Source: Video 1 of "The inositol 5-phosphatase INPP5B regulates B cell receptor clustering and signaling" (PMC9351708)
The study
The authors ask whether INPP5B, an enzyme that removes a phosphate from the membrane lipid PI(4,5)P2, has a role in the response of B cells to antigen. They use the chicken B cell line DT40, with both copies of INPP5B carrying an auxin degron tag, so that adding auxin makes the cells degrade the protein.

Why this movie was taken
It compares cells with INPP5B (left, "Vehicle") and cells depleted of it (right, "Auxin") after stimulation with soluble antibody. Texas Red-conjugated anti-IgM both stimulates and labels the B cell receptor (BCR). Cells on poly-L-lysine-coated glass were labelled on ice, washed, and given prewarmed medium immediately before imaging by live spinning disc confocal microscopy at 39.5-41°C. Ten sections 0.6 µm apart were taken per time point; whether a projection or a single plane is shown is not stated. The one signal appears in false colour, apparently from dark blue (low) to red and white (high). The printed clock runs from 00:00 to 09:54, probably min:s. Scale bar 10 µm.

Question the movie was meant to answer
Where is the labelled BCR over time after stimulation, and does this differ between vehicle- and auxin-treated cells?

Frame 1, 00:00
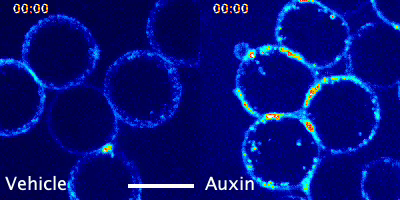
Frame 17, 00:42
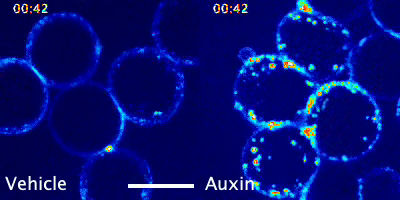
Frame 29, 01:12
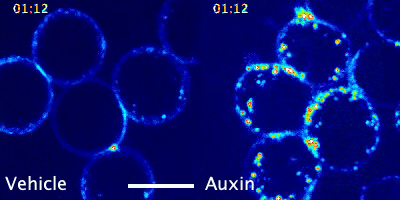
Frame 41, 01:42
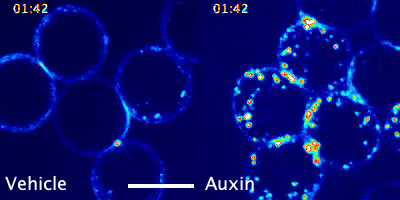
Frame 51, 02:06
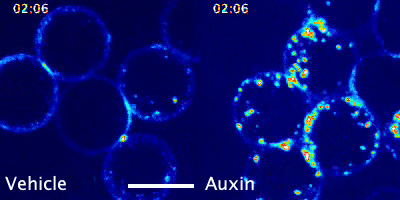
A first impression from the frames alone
A weakly labelled cell in the auxin field keeps a smooth, vehicle-like rim and contact band while bright neighbours bead. Seen: this dim cell keeps a fine, faint rim while bright cells break into beads by 00:42. At about 01:12-02:06 its contact with the uppermost cell is a smooth, tapering band like the early vehicle contacts; discrete spots appear on it around 02:30-02:42. Inference: beading may depend on label or receptor load as much as on INPP5B, so this cell is an internal control for the main confound. Alternatively, it may have escaped degradation, or its clusters may be too dim to resolve. The notes raise unequal labelling but do not use this cell.

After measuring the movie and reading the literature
One depleted-field cell gathers receptor without early clumping
In the enzyme-depleted field, one faint cell gathers its receptors smoothly at a contact for about two minutes, but the rim of its neighbour, about equally faint at the start, breaks into clumps, so this cell does not show that faint labelling prevents clumping.

What cannot be tested comes first. E's far side is outside the image, so the paper's cap test cannot be applied; F and G show too little rim to ask whether they polarise; no INPP5B signal was imaged.

When anti-IgM crosslinks the B cell receptor, most control DT40 cells sweep it into a cap; most INPP5B-depleted cells do not, and take it up in spots. The first reader proposed a faint, smooth cell (E) in the depleted field as a control for unequal labelling.

The observation is partly right. At 72-102 s E, F and G, 3 of 7 auxin cells measured, have no bright rim puncta, while B, C and D have 3 to 8 per 10 um. E's contact band is smooth to 02:06 and spotted from 02:30. But bright cells did not all bead by 00:42: at 42-66 s C is no more granular than E, and B and D were granular at the start.

E is not idle: label gathers at its contact as its free rim empties. Profiles separate the smooth band from A's rim through 02:06, placing it on E; by 02:30 there is a single peak, so the later spots could belong to either cell.

The interpretation is not supported by this cell. A's adjacent rim starts at about E's level (ratio 1.32, 0.91, 1.01), yet A beads and E does not (CV 0.84 v 0.58 and 0.92 v 0.45 at frames 22 and 27; peaks 733 v 214 and 830 v 141). That is one pair, hand-traced. F and C start alike and diverge by 72-102 s, weaker support. Against my reading, the other six cells are nearly ordered by starting label: the brightest bead and the dimmest is smooth. A contribution of label therefore remains open; seven cells cannot settle it.

The ordinary explanation, about 65% likely, is that E belongs to the minority that still polarise. The paper reports about 30% of auxin cells capping, and Figs 3C and S5 show smooth or capped cells beside beaded ones. Why particular cells do so is untested; blots average the population.

E is not simply vehicle-like: its free rim drops to 0.34 of start against 0.61-0.79 in V1-V4. I no longer treat that as special to smooth cells, since beaded B drops to 0.39, and bleaching was not corrected. Useful follow-up would be uncropped fields with starting label, remaining INPP5B and outcome scored per cell.

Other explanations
1) Beading depends partly on label or receptor load: about 25%, as a contributor. For: leaving out A, the smooth cells G, E, F (85, 150, 182) and beaded C, D, B (172, 253, 302) are nearly in order of start level; rho against CV at 72-102 s is about 0.66 in 6 cells (my arithmetic from a check, not significant). Against: A, hand-traced at about E's level, beads (1 of 1 matched neighbour); F starts about level with C yet is smoother at 72-102 s (0.23, 0 puncta v 0.49, 2.9), though barely so at 42-66 s (0.22 v 0.29). All 7 cells by a check: rho 0.0-0.54, p at least 0.2, including A's unreliable value. Too few cells to exclude it. 
2) E escaped degradation: about 25% as a reason behind the best explanation, not exclusive of it. For: a faint residual band on blots. Against: none at single-cell level. 
3) E's clusters too dim to resolve: about 10%. Against: 3 of 3 scaled cells still bead at 72-102 s; scaled C does not stand out at 42-66 s. 
4) The band is A's membrane or gap light: about 10% up to 02:06 (two peaks); open from 02:30 (one peak). 
5) Focus or drift: about 5%; A beads in the same plane while E's rim stays a thin line.

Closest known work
Nearest: PMC9351708 (the source; opened in passages and figures). Same: this field, and a residual capping fraction after INPP5B loss. Left as new: only the per-cell comparison of starting label with beading, in 7 cells. PMC9398492 (opened in passages): IgM caps in some leukaemia samples and not others; differs: between patients, no degron. PMC4031500 (opened in passages): DT40 BCR clustering; no capping heterogeneity in the passages read. PMC2362654 (search opening only): growth arrest depends on extent of IgM crosslinking; different readout. Nothing closer in checks.

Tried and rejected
Standard jet table fitted badly, replaced. First rim metric had shuffled print columns and was arc- and noise-sensitive, replaced by; a check failed. Circle tracking fails on A; it was hand-traced and tested with trace jitter. Vehicle-v-auxin brightness matching rejected as proof: panel backgrounds differ and display scaling is unknown. Withdrawn: faster rim emptying as a mark of smooth cells (B contradicts it).

